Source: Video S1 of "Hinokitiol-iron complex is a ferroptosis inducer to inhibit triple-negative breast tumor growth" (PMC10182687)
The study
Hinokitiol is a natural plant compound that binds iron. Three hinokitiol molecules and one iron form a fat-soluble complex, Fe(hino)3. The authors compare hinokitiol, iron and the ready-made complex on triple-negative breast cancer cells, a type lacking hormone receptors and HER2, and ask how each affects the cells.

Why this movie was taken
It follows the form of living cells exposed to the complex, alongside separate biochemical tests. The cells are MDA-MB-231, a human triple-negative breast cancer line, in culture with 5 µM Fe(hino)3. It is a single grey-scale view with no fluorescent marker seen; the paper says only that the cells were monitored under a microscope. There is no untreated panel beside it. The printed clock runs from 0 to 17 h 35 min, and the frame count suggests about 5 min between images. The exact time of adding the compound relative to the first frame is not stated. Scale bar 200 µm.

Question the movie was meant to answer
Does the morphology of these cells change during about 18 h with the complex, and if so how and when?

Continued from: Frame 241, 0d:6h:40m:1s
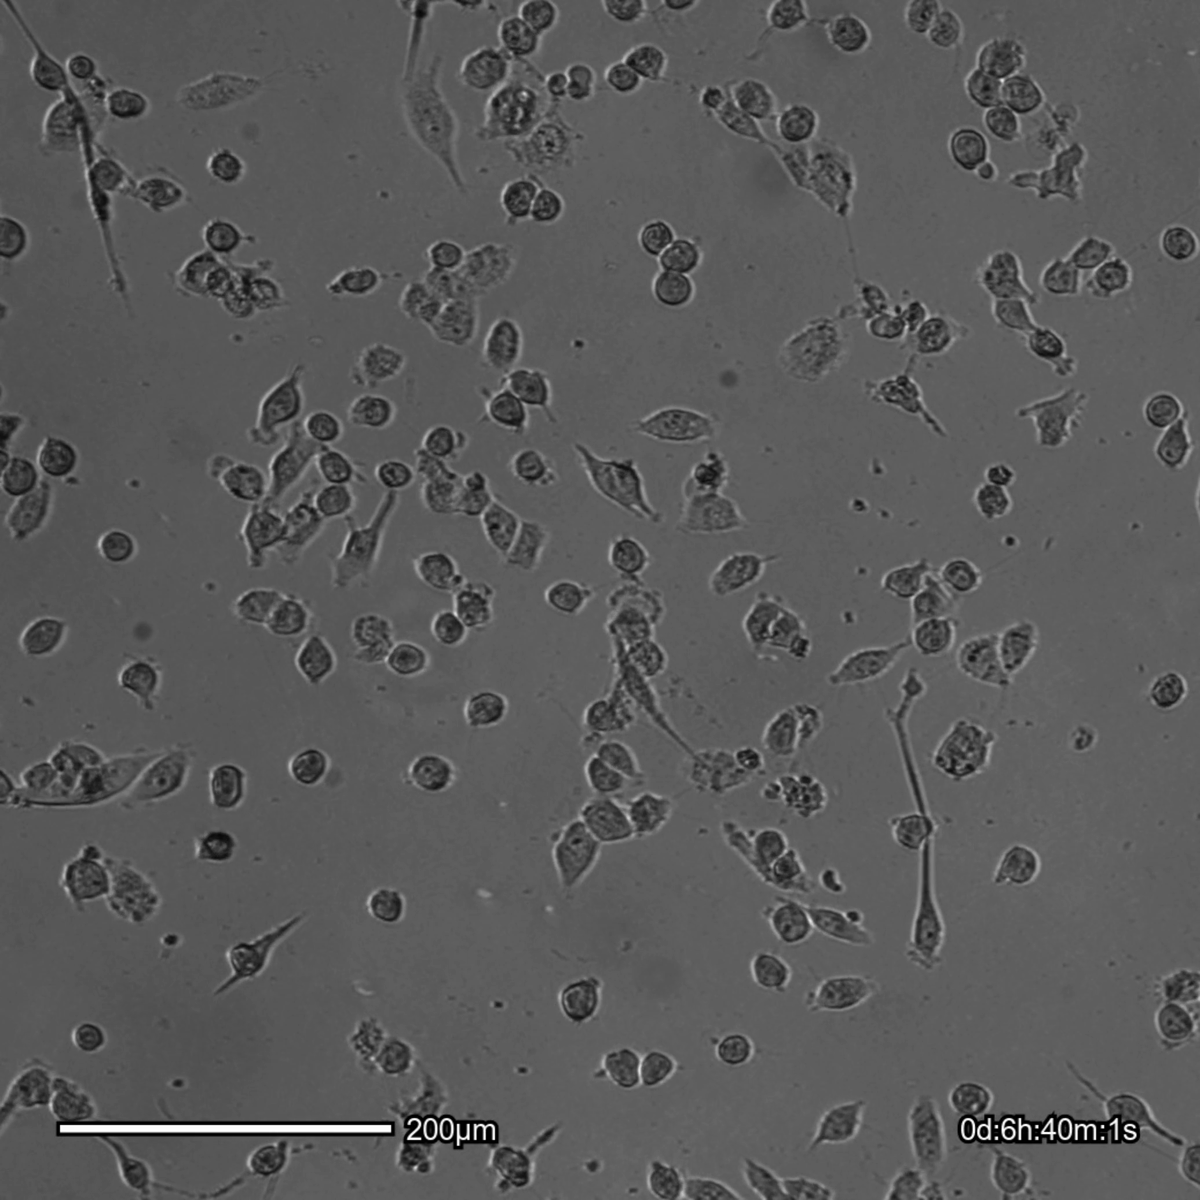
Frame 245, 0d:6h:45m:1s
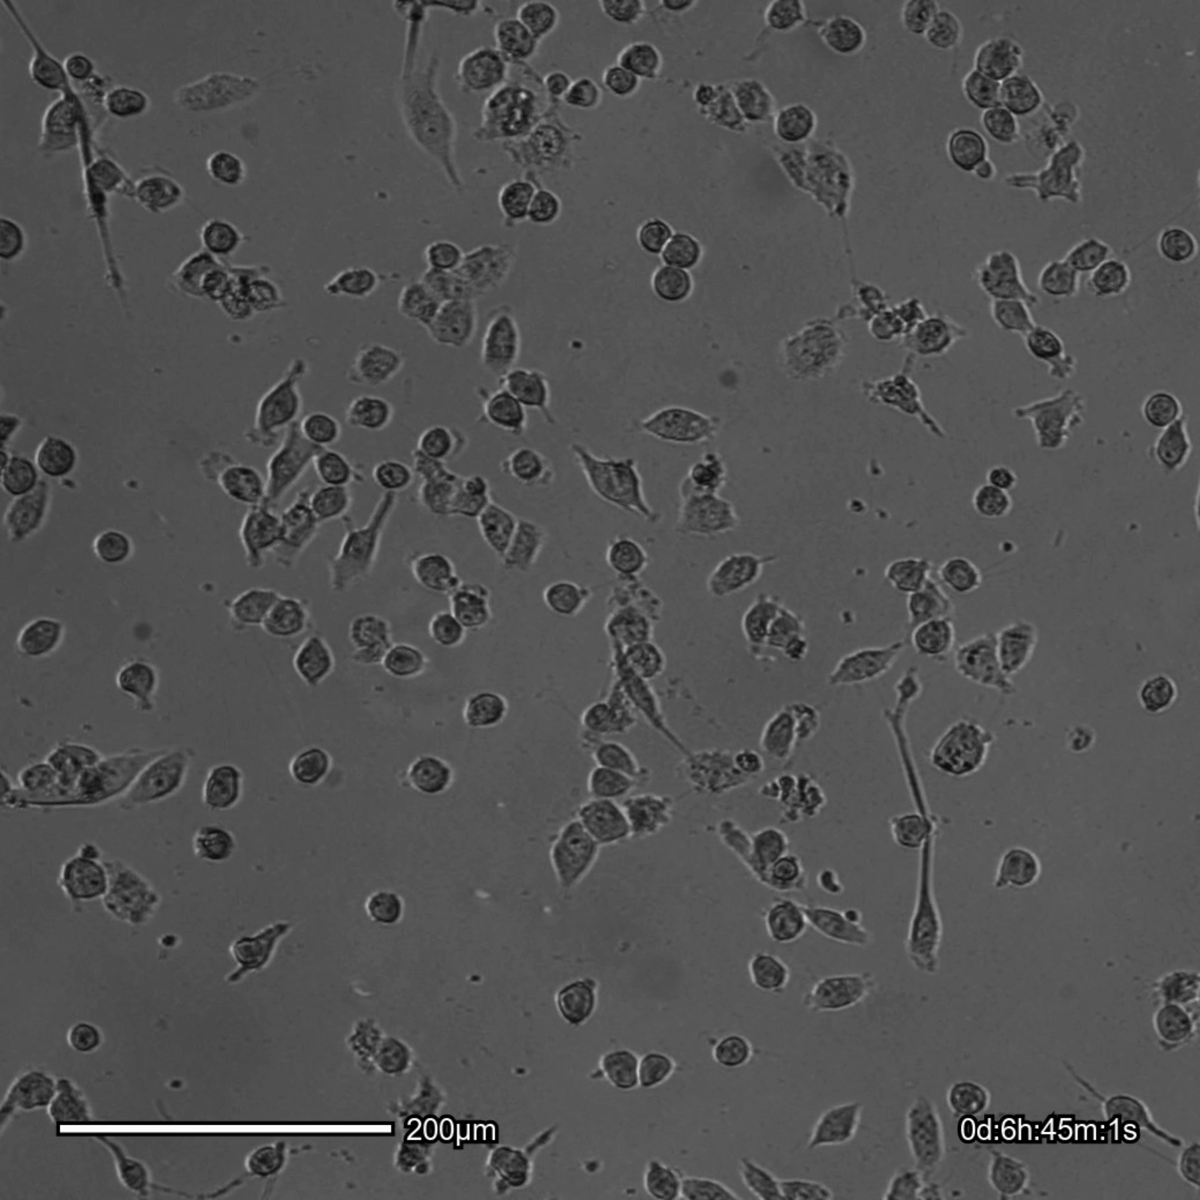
These cells keep losing their anchors one at a time, and the clearest example is the lower-left spindle, which reels in both thin processes within five minutes while its body stays compact. Shortening from both ends fits cortical contraction pulling against adhesions that are giving way, rather than crawling, which would usually extend one end as the other withdraws.

Near the top, right of centre, an elongated cell loses the tail that joined it to a broad, spread neighbour and gathers into a short, knobbly body. The neighbour stays flat, so the release is local to one cell. Its rough surface could be blebbing or simply membrane left slack by retraction.

The lobulated cell right of centre separates further into small bodies with gaps between them, again favouring apoptotic-type fragmentation, though no marker confirms it. The knobbed cell left of centre shows no clear progression, so early death there remains unproven. Most other cells, including the long right-hand spindle, hold their form.

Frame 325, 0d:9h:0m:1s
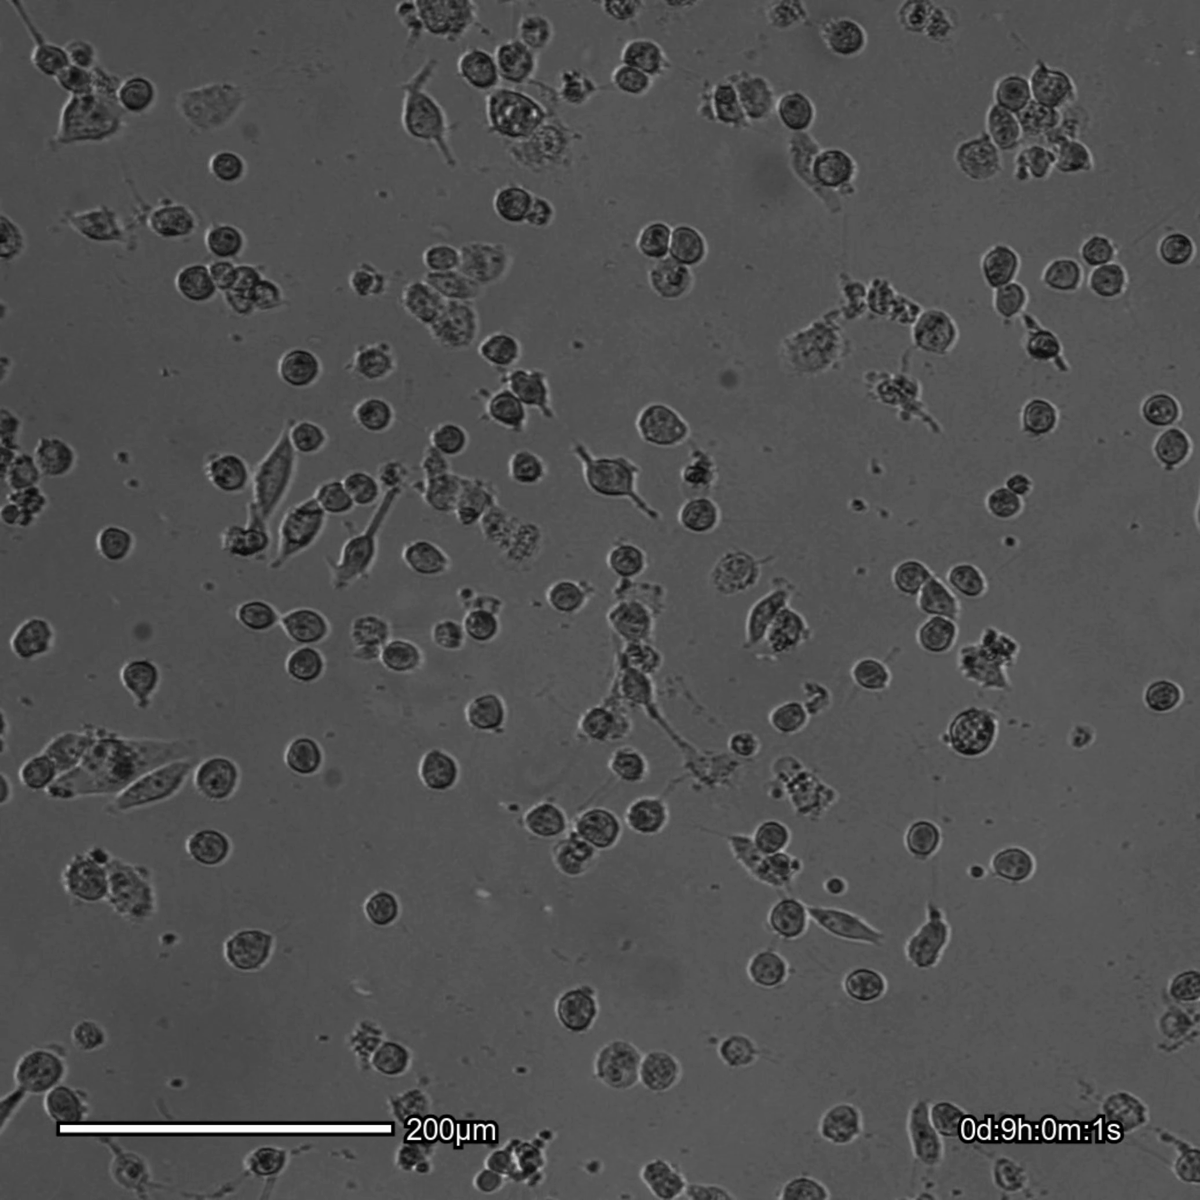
Anchor failure now reaches the most persistent cells, and more of the population is probably dying. The long spindle right of centre holds to 7h25, then recoils by about 90 µm within ten minutes, leaving a short body with a fine thread by 8h. The upper-left spindle draws in its long lower arm by 7h30. Recoil this fast after hours of holding again fits adhesions that fail abruptly under cortical tension.

Rounding and death remain separable: the lower-left spindle is now a rounded, intact cell, while one of an attached pair at the right and a cell at the left edge become lobulated by about 8h10.

A second appearance emerges. Two flat, adjoining cells near the centre carry a smooth, clear margin around a granular interior until 8h10, then lose that outline one after the other within about 15 minutes, without first rounding. Such a quick loss suggests a swollen membrane giving way, perhaps necrosis or ferroptosis. Rounded cells can take a similar turn: the sister pair born near 3h loses its bright, sharp rim between about 8h30 and 9h10. Apoptosis alone is therefore too narrow a reading. A few spindles persist, and one upper-left cell re-elongates by 9h, so some still remodel their shape.

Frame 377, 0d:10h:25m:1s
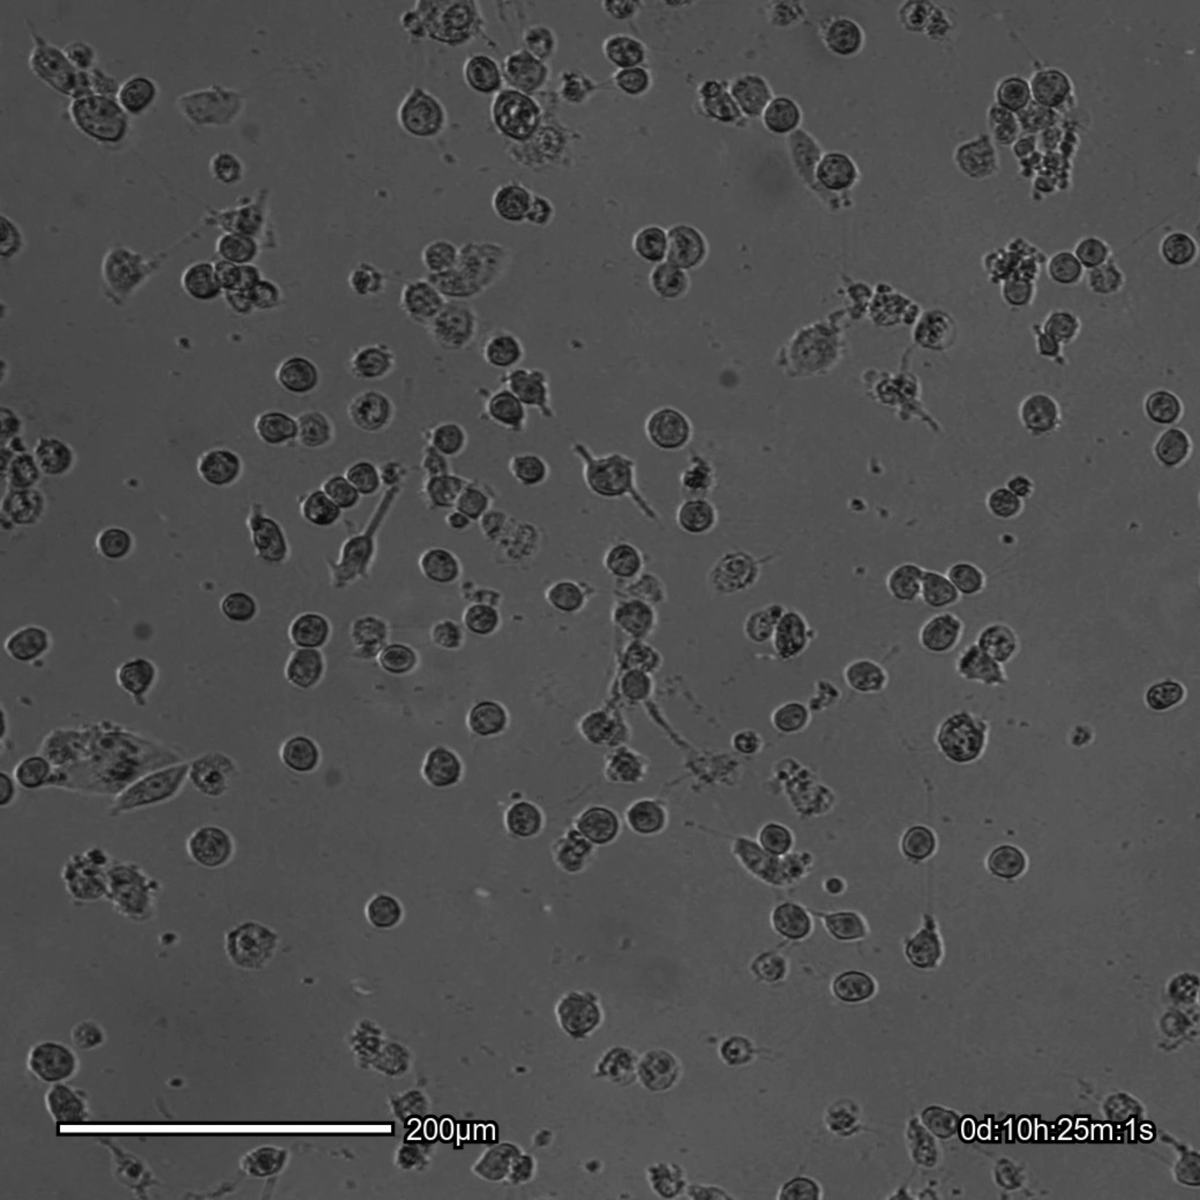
More rounded cells are beginning to die in place, while most of the remaining spindles release. Left of centre, two adjoining spindles become compact within the first ten minutes; a cell near the top shortens its two thin processes between 9h and 10h, and a spindle at lower right shortens mostly between 9h50 and 10h.

Several cells already rounded now turn pale and granular with fainter edges. One left of centre fades between 10h05 and 10h10. One beside the broad lower-left cell first lifts a clear crescent of membrane at about 9h40 and is a pale remnant by 10h. Neighbours stay sharp, so focus is an unlikely cause. Water entry followed by leakage through a failing membrane would explain this, by necrosis or ferroptosis. Others break up instead, such as an upper-right cell lobulated within five minutes at 9h25, so more than one death route remains possible.

The upper-left cell that re-elongated retracts to a compact body by 10h, then flattens again with a broad margin by 10h25, so it is cycling between losing and remaking adhesions and is not simply failing. The central two-armed cell barely changes; persistent shape alone need not mean it is healthy.

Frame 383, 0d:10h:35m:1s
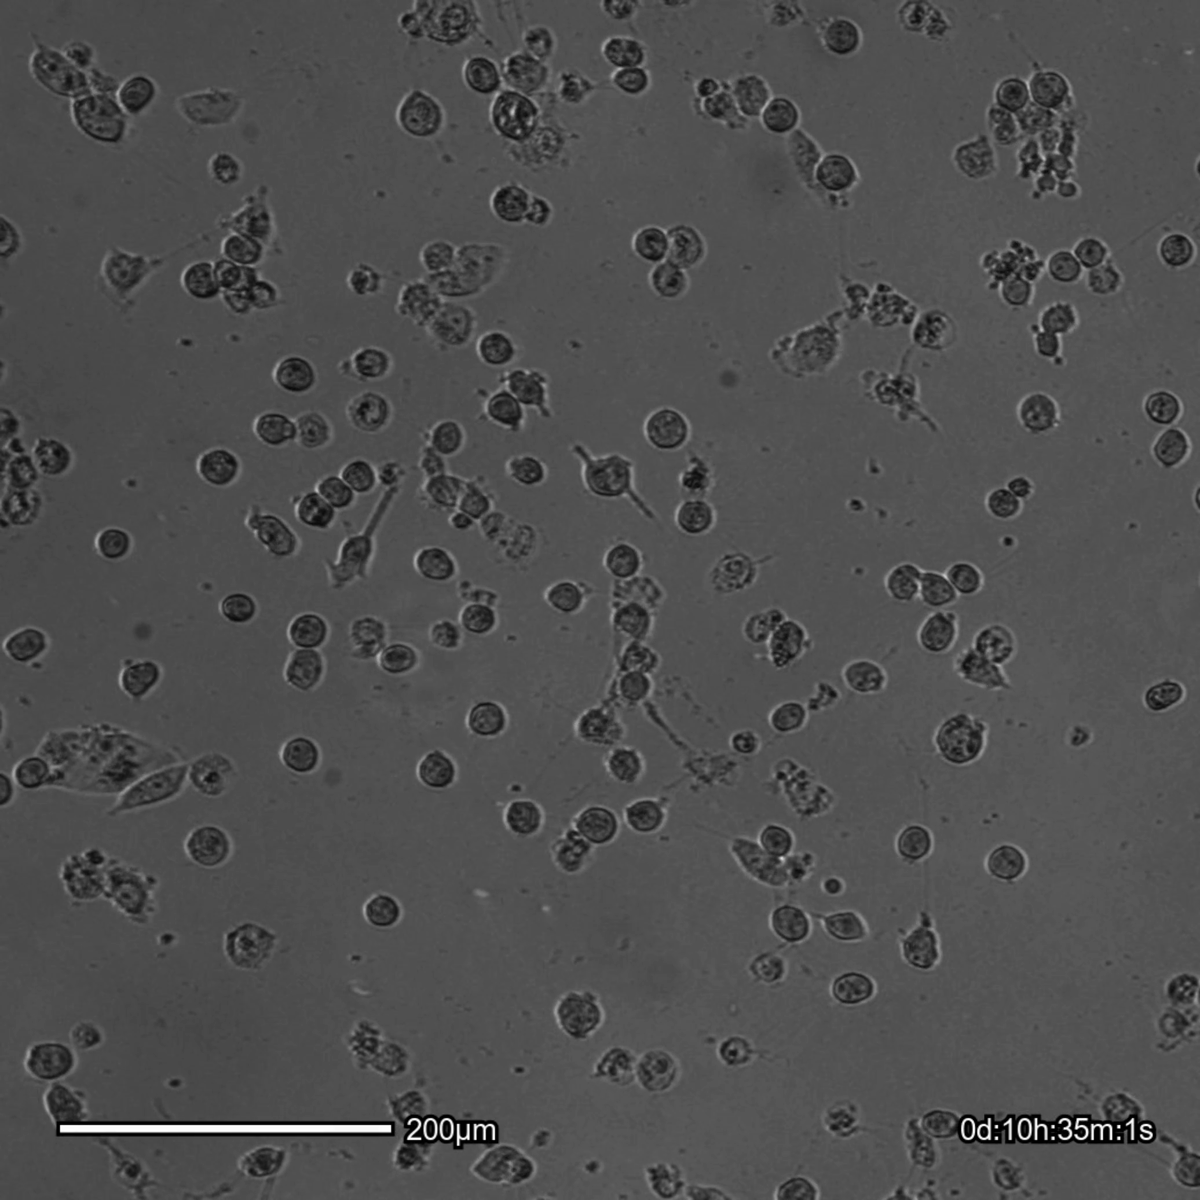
Rounded cells keep a contractile, blebbing cortex over these ten minutes, and in some of them this turns into apparent break-up. In the group left of the upper centre, one cell changes from a fairly smooth ball to a cluster of small knobs, mostly in the last five minutes. That speed suits membrane detaching from the actin cortex and being pushed out by myosin-driven pressure, as in apoptotic blebbing, though nothing here reports caspase activity.

The lowest cell of the central column does the reverse: it is knobbly at first and clearly smoother by 10h35. A neighbour roughens at 10h30 and then partly smooths. Blebs can therefore retract, so a knobbly surface alone does not show commitment to death.

Anchor release is now minor. One small cell above the broad lower-left cell loses its short tail, while the central two-armed cell and the tailed spindle hold. Pale, granular cells show no clear further change.

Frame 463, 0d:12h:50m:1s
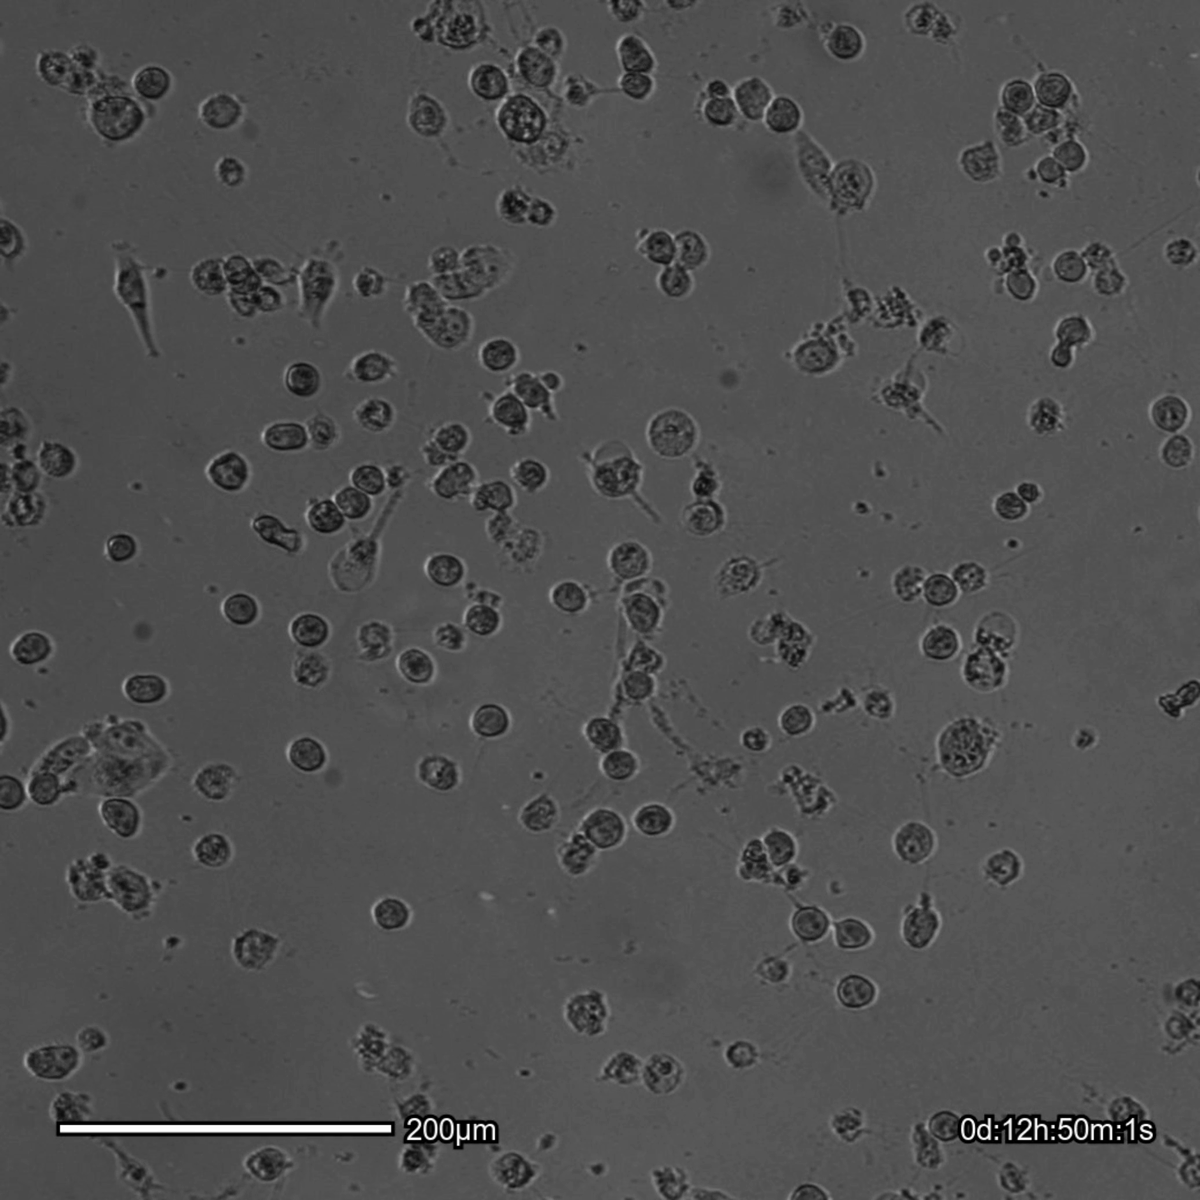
Volume control is now failing in more cells, and clear domes and bulbs become common beside the blebbing. The central two-armed cell lifts a clear dome from about 11h20 as its upper arm breaks back, and the dome is large by 12h20. The tailed spindle to its left inflates at its base into a pale, smooth bulb from about 11h to 11h20, and one of a pair right of centre carries a bubble by 11h that is almost empty at 12h50. A round cell above the two-armed cell widens and pales, and one beside it lifts a clear crescent by 12h20. Water entering beneath a membrane that has come off its cortex would explain this. It gives more weight to ferroptosis, secondary necrosis or another lytic death, though no marker tests any of them.

Other cells stay knobbly, and one at the right edge narrows into a kinked shape whose meaning is unclear. An upper-right knobbly cluster becomes a few smooth bodies, so part of its break-up was reversible blebbing.

Some cells survive. The upper-left cell that had retracted at 10h draws out into a spindle by 12h, and another at the edge of the nearby cluster stretches by 12h50, so adhesion and actin remodelling persist. A flat, pale cell above them rounds up with a sharp edge by 12h, so thinness alone can make a spread cell look pale.

